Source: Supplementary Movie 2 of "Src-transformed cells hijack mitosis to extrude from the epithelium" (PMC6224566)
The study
The authors switch on the oncogene vSrc in scattered cells of the enveloping layer (EVL), the simple squamous epithelium surrounding the early zebrafish embryo, and film what those cells do among normal neighbours.

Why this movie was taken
It gives a cross-section (xz) view of one vSrc cell, also followed in xy in Supplementary Movie 1. Embryos carry tamoxifen-inducible Gal4 in the EVL and were injected with UAS:EGFP-vSrc; tamoxifen was added at 50-70% epiboly and live confocal imaging began around tailbud stage. Green is a computer-generated surface (Imaris) fitted to the EGFP-vSrc signal, so it shows cell outline and volume, not raw fluorescence. Red is most likely the EVL-specific actin marker Lifeact-Ruby, as in Movie 1; the caption does not name it. There is one panel, with no printed label for the outer or inner side of the embryo. Scale bar 10 µm. The printed clock runs from 0 to about 3 h 4 min (last digits hard to read).

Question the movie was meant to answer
How do the shape and position of a vSrc-expressing cell change over time relative to the epithelial layer, seen from the side?

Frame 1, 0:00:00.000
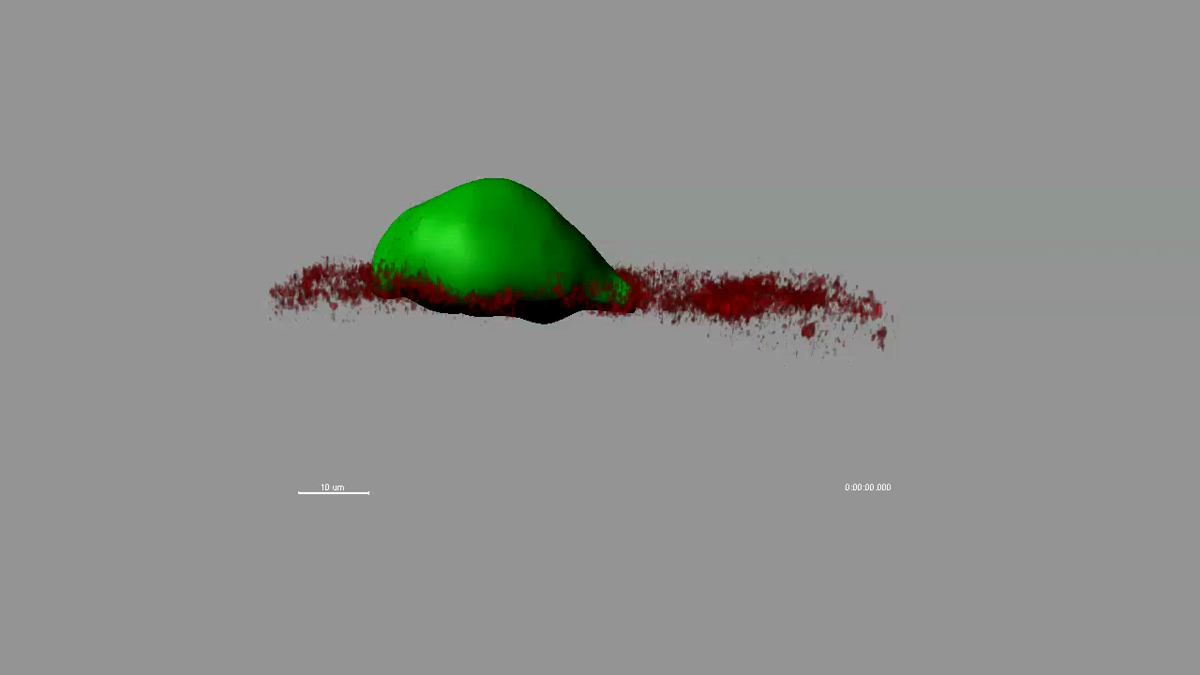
The enveloping layer is a one-cell-thick sheet of flat epithelial cells, joined by tight and adherens junctions, that covers the zebrafish embryo, faces the surrounding fluid with its apical side and rests on the deep cells below. In normal EVL, cortical actin and junctions hold each cell thin and spread. vSrc is a constitutively active tyrosine kinase; in other epithelia it phosphorylates junction and adhesion proteins and remodels actomyosin, and Src-transformed cells among normal neighbours can be extruded. The experiment asks whether one such cell keeps its place in the sheet.

At the first time point the vSrc cell is still seated in the epithelium but no longer flat. Its EGFP-vSrc surface is a dome about 35 µm wide and 20 µm tall, standing some 12 µm clear of the thin actin band (probably Lifeact-Ruby) that marks the layer. Its base remains broad and level with that band, and one side tapers into a thin edge that meets the neighbours, so it has probably kept its lateral contacts. Expression began before imaging, so vSrc may already have raised cortical tension and rounded the cell. Entry into mitosis could also round it. The bulge probably faces outward, though the view carries no orientation label.

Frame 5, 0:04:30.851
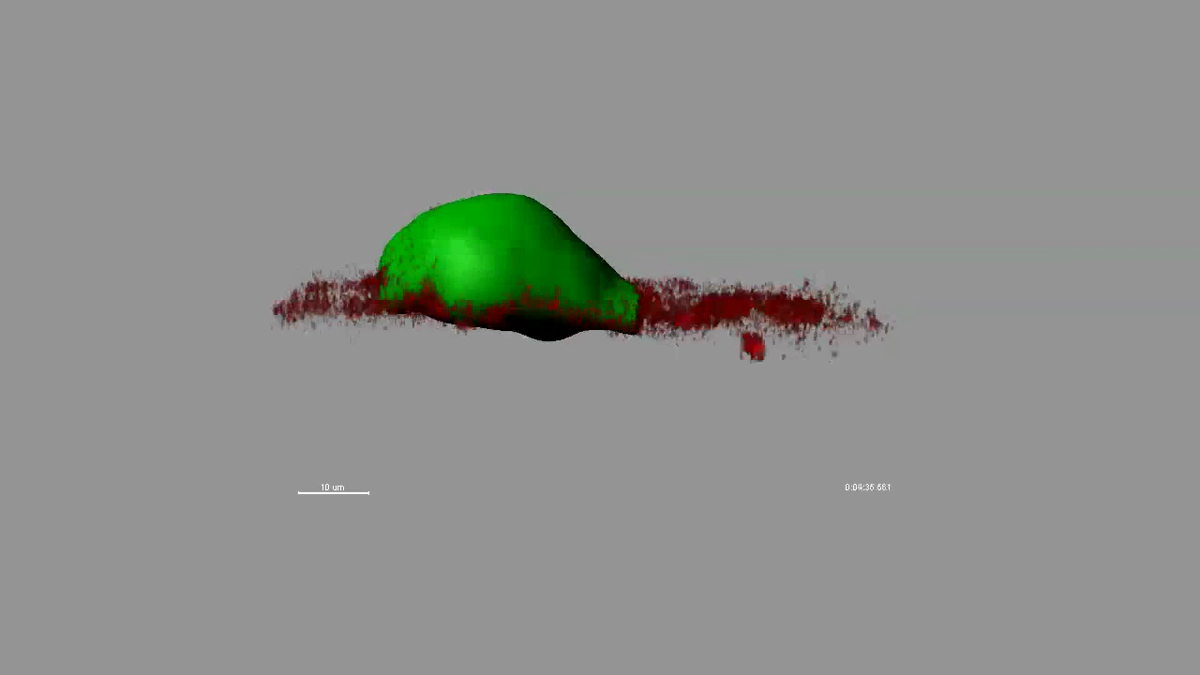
The vSrc cell is holding its domed shape and staying anchored in the sheet. Over about four and a half minutes it stays close to 35 µm wide and 20 µm tall, and it sinks only as far as the whole actin band does, roughly 2 µm, so this is embryo or stage drift rather than movement relative to the layer. The base has not visibly narrowed, so there is no sign yet of the neighbours closing beneath it.

The clearest change is at the tapered side, where the thin edge becomes a blunter, taller face against the neighbouring cell, step by step. The cell is probably pulling in its flattened margin and deepening that contact, as would happen if vSrc were raising actomyosin tension, though the fitted surface could exaggerate the squared end. Actin flecks also reach higher on the opposite flank, and could belong to either the vSrc cell or its neighbour. The lack of further rounding neither excludes mitosis nor supports it.

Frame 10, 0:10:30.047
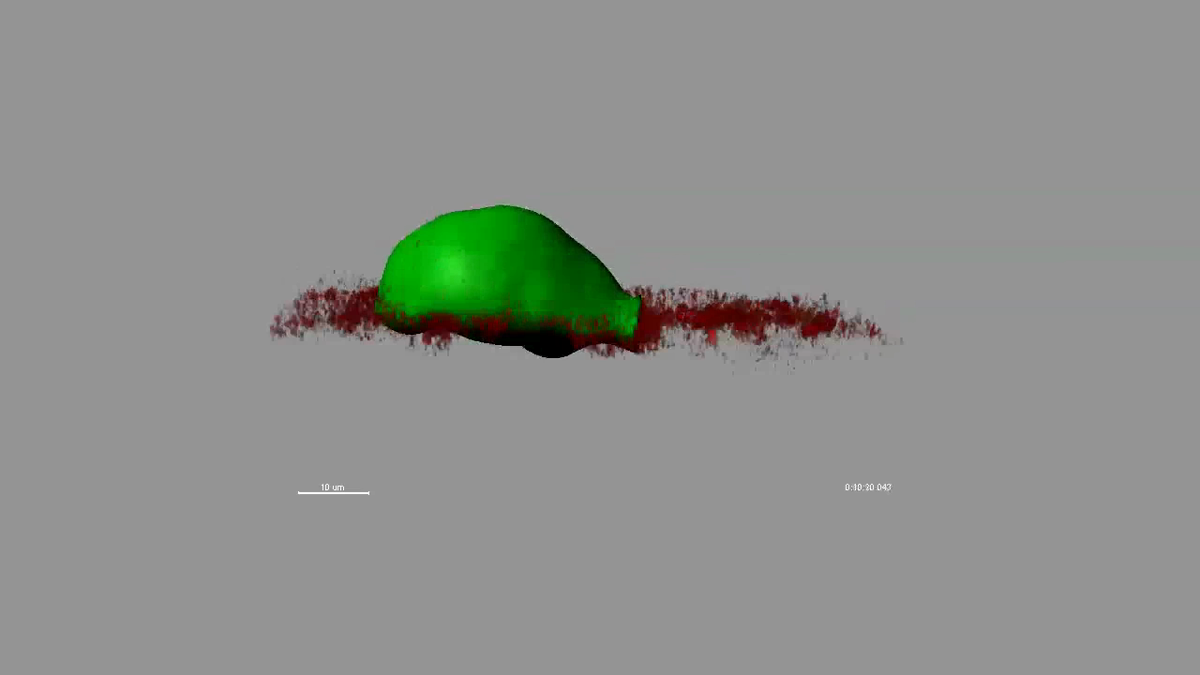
The vSrc cell is still a broad, anchored dome and has not begun to leave the sheet. Over these six minutes it stays about 36 µm wide and 21 µm tall, and it sinks by just under 2 µm together with the actin band, so drift continues with no clear movement relative to the layer. Its base remains broad, with no sign of neighbours closing beneath it.

What changes is local. Actin becomes denser where the tapered margin meets its neighbour and stays so through the second half of the interval, while the underside beside it becomes slightly indented. Contractile actomyosin is probably building at that contact, but Lifeact-type signal reports filaments, not tension, and cannot say which cell owns them. The blunt end itself lengthens and shortens without further deepening, so my earlier reading of a steadily retracting margin now looks too strong, and the actin flecks on the opposite flank have thinned out, suggesting transient fluctuation.

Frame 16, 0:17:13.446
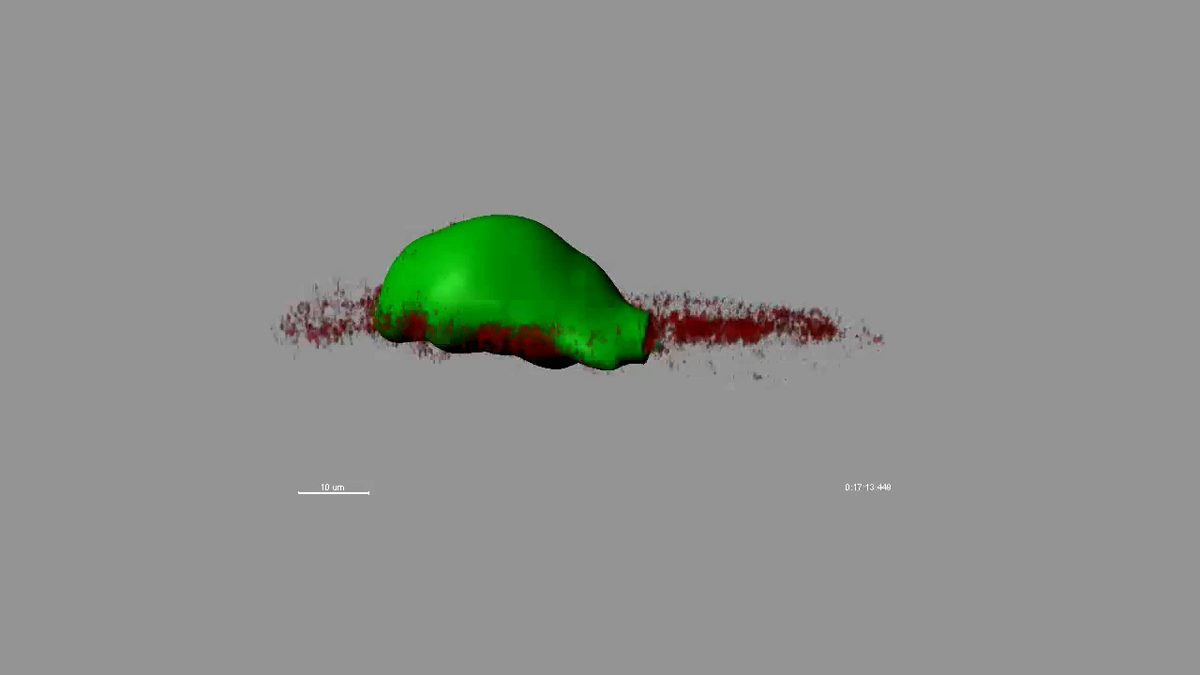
The vSrc cell remains an anchored dome and is still not leaving the layer. Over nearly seven minutes it sinks about 1.5 µm together with the actin band, its top stays the same height above that band, and its base is as broad as before, spanning about 37 to 39 µm.

The slow change is at its low margin, where the shallow indentation in the underside fills out into a rounded lobe and the blunt end thickens by 1 to 2 µm. Cytoplasm is probably shifting into this edge, or the cortex there is relaxing. Small pieces of the fitted surface appear just beyond the end, so a thin margin may continue past it and the flat face may be partly a fitting artefact.

The dense actin at this contact thins from mid-interval, so my suggestion that contractile actomyosin was building there now looks weak. Flecks on the opposite flank return briefly and fade, again consistent with fluctuation. No basal actin closure is evident.

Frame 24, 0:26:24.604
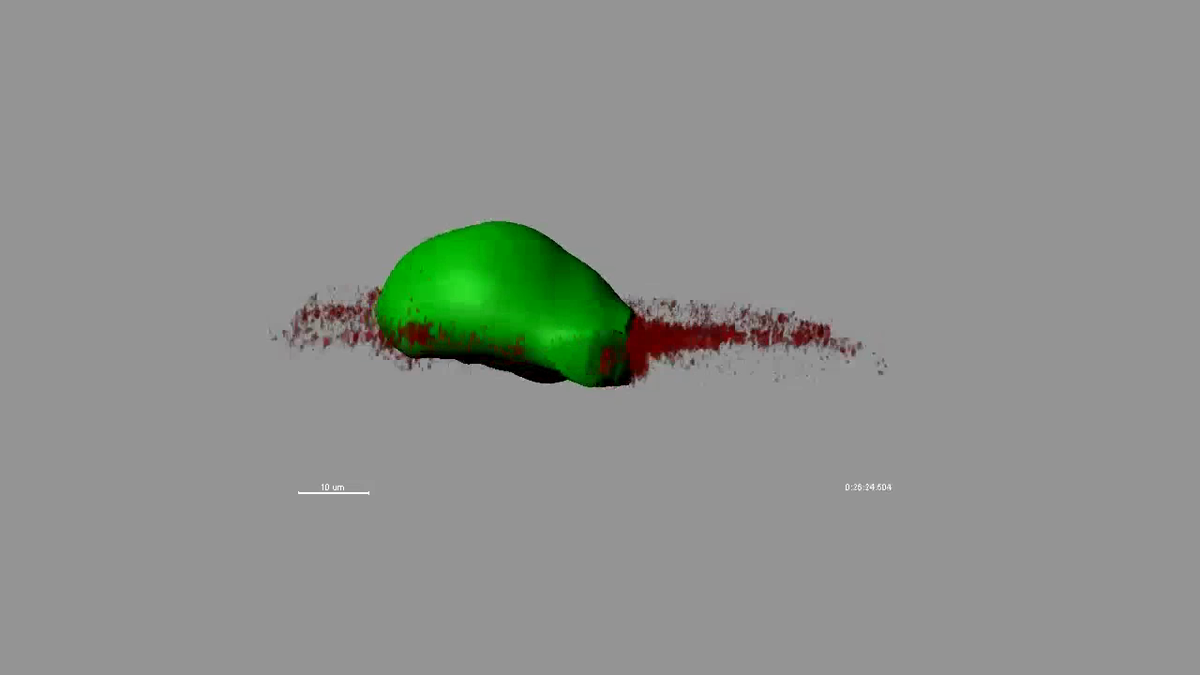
The vSrc cell is shortening its low margin and deepening its face against the neighbour, while staying anchored in the sheet. The short lip at that margin pulls in by about 2.5 µm, mostly in the first half of the interval, and then holds. The face grows from roughly 7 to 8 µm to about 10 µm tall, as the lobe beneath it reaches lower than the drift of about 1 µm explains.

Actin gathers at this contact as the lip shortens and remains dense to the end, spanning much of the face, while patches along the cell's broad base thin out. Actomyosin is probably contracting the margin, with displaced cytoplasm filling the lobe, so I was too quick to call local actin buildup weak. A pulling or remodelling neighbour could look similar, and the fitted surface may be clipping a thin edge. The base stays broad, without visible closure beneath it, so extrusion is not yet evident.

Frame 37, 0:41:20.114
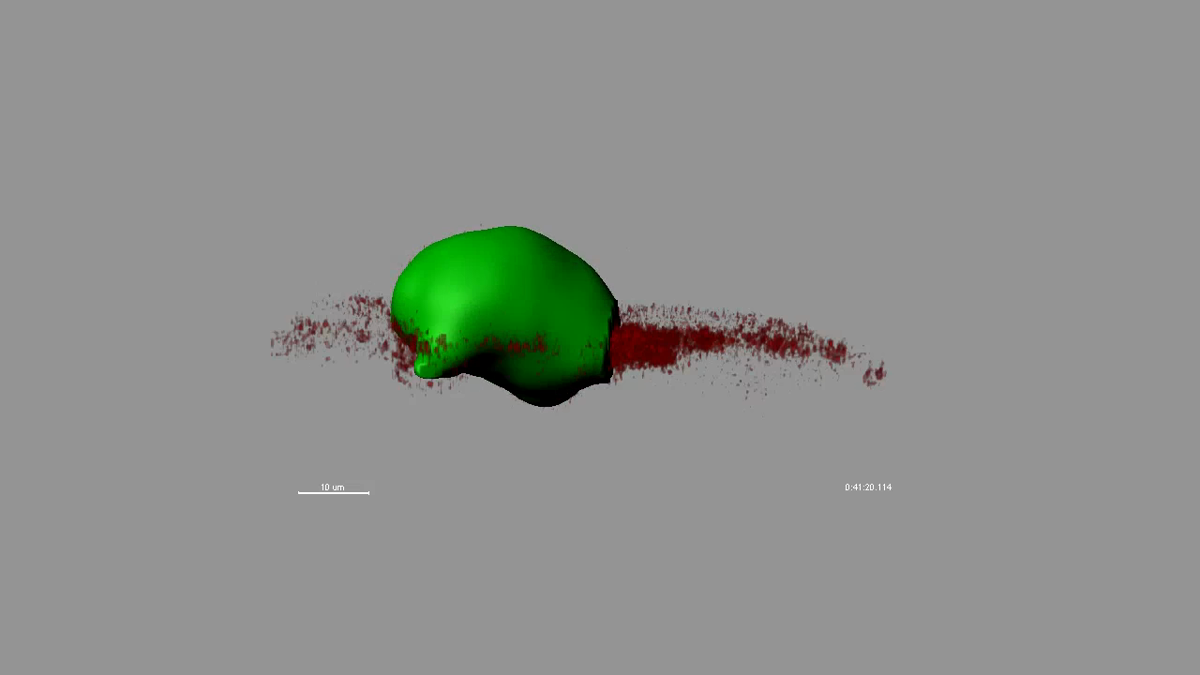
The vSrc cell is now rounding as a whole, drawing in both flanks while remaining in the sheet. It narrows from about 36 to 32 µm and deepens from about 23 to 26 µm, so contraction is no longer confined to the low margin. Its top stays nearly level with respect to the drifting actin band, while a rounded lobe pushes 1 to 2 µm further beneath the band. The cell is therefore thickening mainly toward its probable basal side, not rising out of the layer.

On the opposite flank, the cell keeps a small foot amid actin flecks. It narrows to a knob, then shortens and broadens again, perhaps as a residual adhesion or a bleb, though surface fitting could exaggerate it. The underside arches between foot and lobe.

Actin stays dense at the steep neighbour contact, consistent with sustained actomyosin tension there, although its owner remains unclear. Mitotic rounding is still possible. No actin closure beneath the cell is evident.

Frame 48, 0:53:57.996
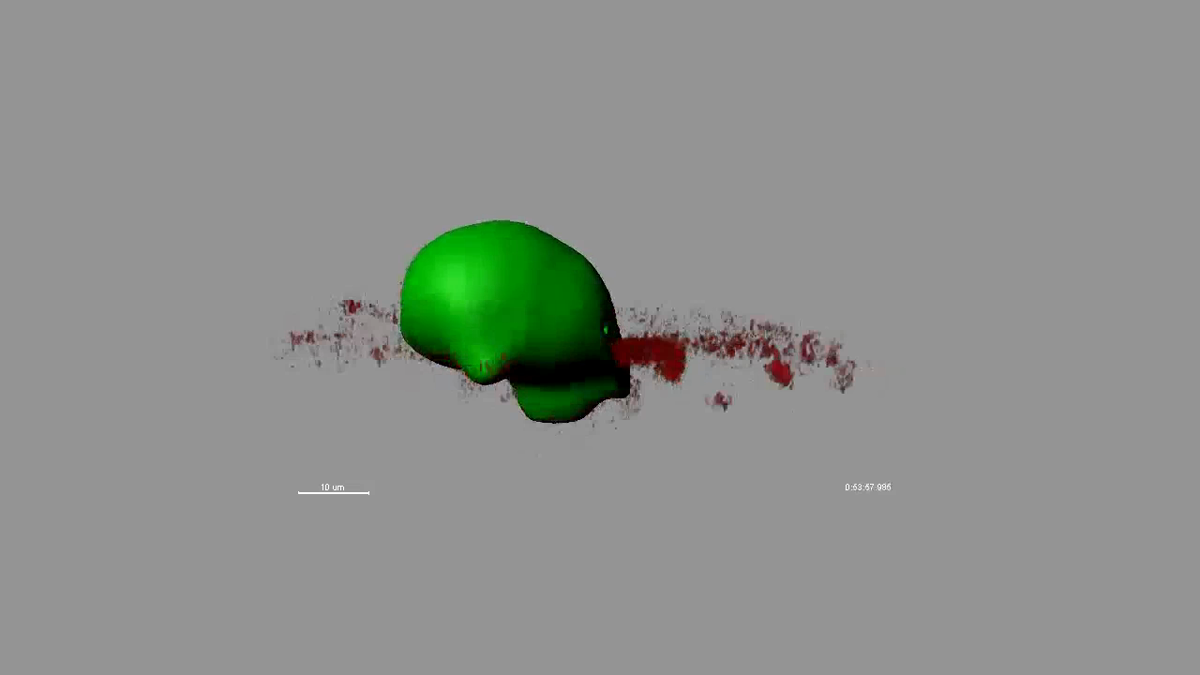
The vSrc cell is narrowing its attachment to the sheet, the first clear step that could lead to extrusion, though it has not left. The small foot on its opposite flank slides about 8 µm inward, fastest around the middle of the interval, leaving that flank overhanging. A crease at the actin band deepens and divides a large dome from the lower lobe. The cell grows from about 25 to 28 µm tall, and allowing for drift its top now rises 1 to 2 µm above the band while the lobe reaches slightly deeper.

The cell is probably being squeezed at junction level, by its own actomyosin, by its neighbours or both. Actin stays dense at the neighbour contact, but no continuous ring is visible. Flecks gather around the lobe, then thin, so they do not show basal closure. A division-like furrow is also possible, but it would be misoriented: in another early embryonic epithelium, the frog gastrula, spindles are held in the plane of the sheet [PMC3332010], so an ordinary furrow would cut across the layer, whereas this crease runs parallel to it. Late on, the dome draws back above this contact while the lobe's edge remains below.

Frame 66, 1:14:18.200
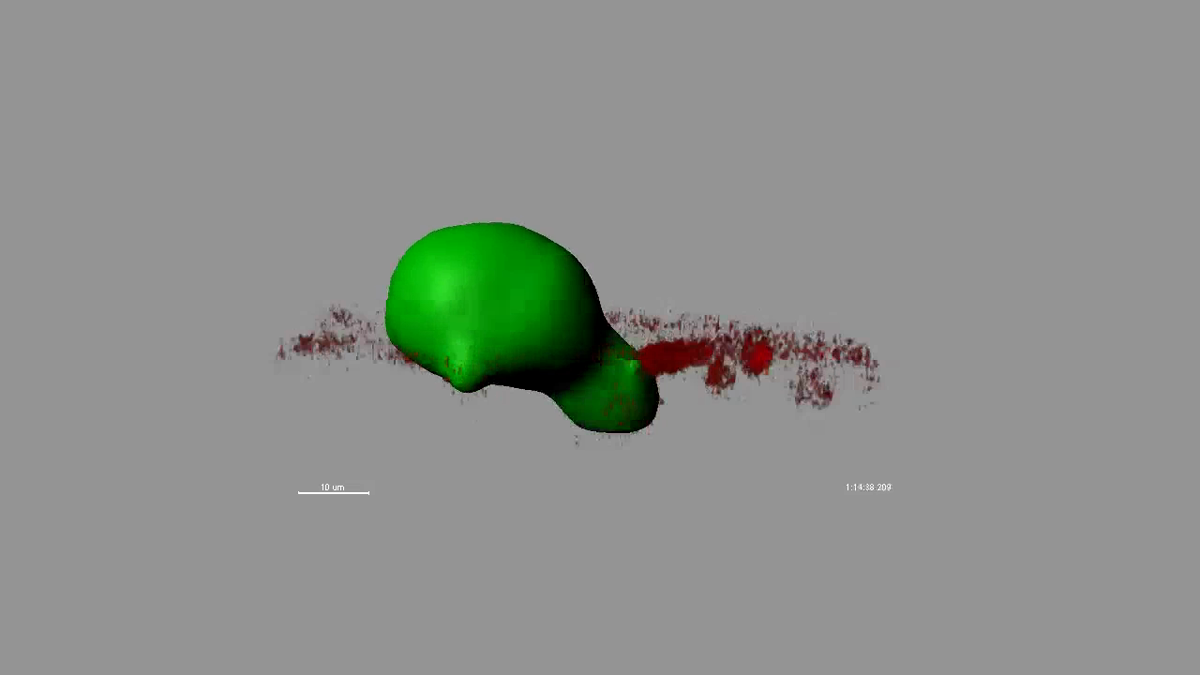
The vSrc cell is separating into a large outer dome and a smaller lobe that stays attached to the sheet, while remaining one connected cell. The dome shifts about 2 µm away from the actin-rich neighbour contact, as the lobe and contact move 3 to 4 µm the other way. A sloping neck opens between them, mostly late in the interval. Allowing for drift, the dome rises about 1 µm at most and the lobe goes no deeper.

The lobe is probably an anchored part of the cell being stretched, with dense actin meeting its upper shoulder, though active protrusion beneath the neighbour could look similar. Actin briefly lines the lobe's outer face and then recedes, so no stable ring or basal closure is shown. The opposite foot flattens, then returns, so its earlier inward slide did not establish detachment. The neck is now oblique and has formed over tens of minutes, slower than an ordinary cleavage furrow, so a normal division is unlikely, but a slow or misoriented cytokinesis-like constriction is not excluded.

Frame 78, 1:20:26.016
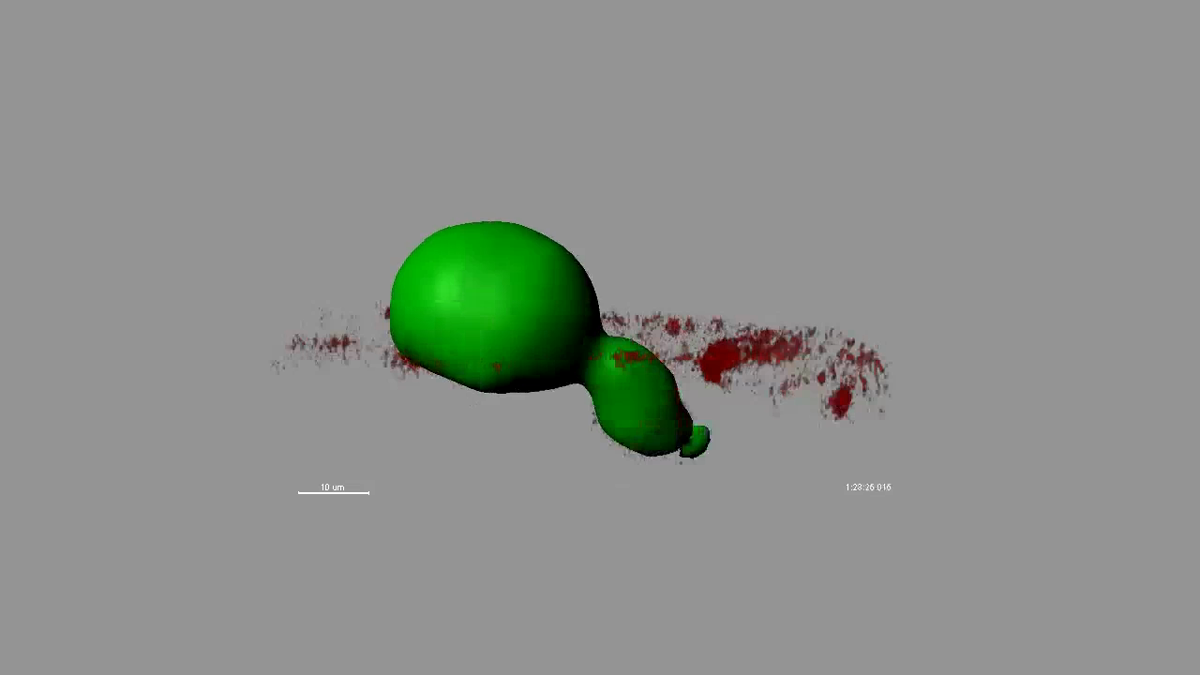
The vSrc cell is constricting between its dome and its lobe, while the lobe becomes mobile and reaches deeper beneath the neighbouring epithelium. The neck narrows from roughly 11 to 7 µm but stays continuous. The dome rises no further above the actin band. Its opposite foot melts into a smooth, rounded base, probably as its last adhesion there releases, though that foot has returned before.

The lobe extends about 3 µm deeper and 5 µm outward. Its tip first points down, then swings sideways under the neighbour, rounds into a knob and ends as a bead about 4 µm across. The bead may have pinched off, or may be joined by a bridge too thin for the fitted surface. Such quick reshaping favours protrusion or blebbing over the passively stretched anchor I proposed.

The dense actin patch now lies several micrometres from the lobe, so it probably belonged at least partly to the neighbour. Sparse actin crosses the lobe's shoulder near the neck, but no constricting ring is resolved.

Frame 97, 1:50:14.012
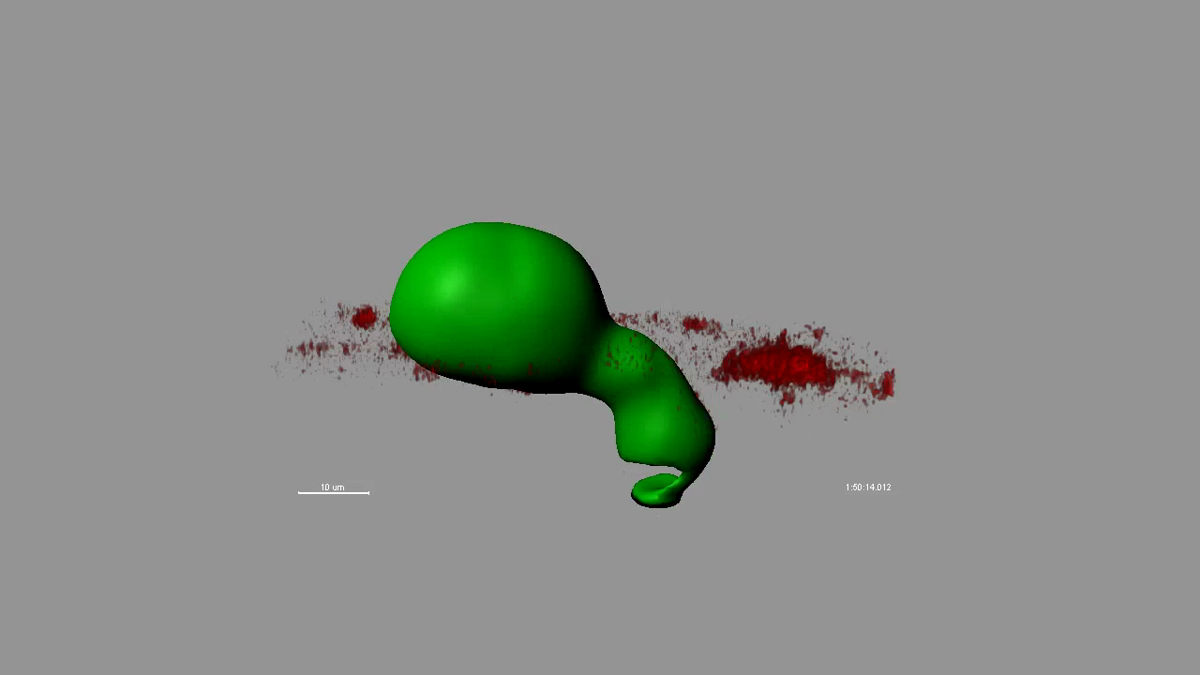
The vSrc cell is extending its lobe deeper below the sheet while the neck to its dome first tightens and then reopens, so the constriction I described was reversible. The neck narrows from about 7 to 5 or 6 µm in the first few minutes, then widens to 10 or 11 µm and remains broad. No stable ring holds it yet, but reopening does not decide between a regressing cytokinesis-like furrow and a fluctuating squeeze by the sheet.

The dome barely moves and rises no further, but the lobe's tip reaches about 7 µm deeper. The tip is blunt, pointed, then bent back beneath the cell, consistent with an active protrusion or bleb fed with cytoplasm through the neck. The earlier bead is gone almost at once, so there is no support for pinch-off. The hollow, curled end is probably an incomplete surface fit where EGFP-vSrc is thin or dim.

Actin beyond the lobe consolidates into a plaque about 17 µm long, separated from the vSrc surface. In the surface view of the same cells (Supplementary Movie 1), the matching actin lies where a second cell bright with EGFP-vSrc meets a weakly labelled neighbour, so it probably belongs to that contact rather than to a normal cell answering this one. No basal actin closure is evident, and the cell has not been extruded.

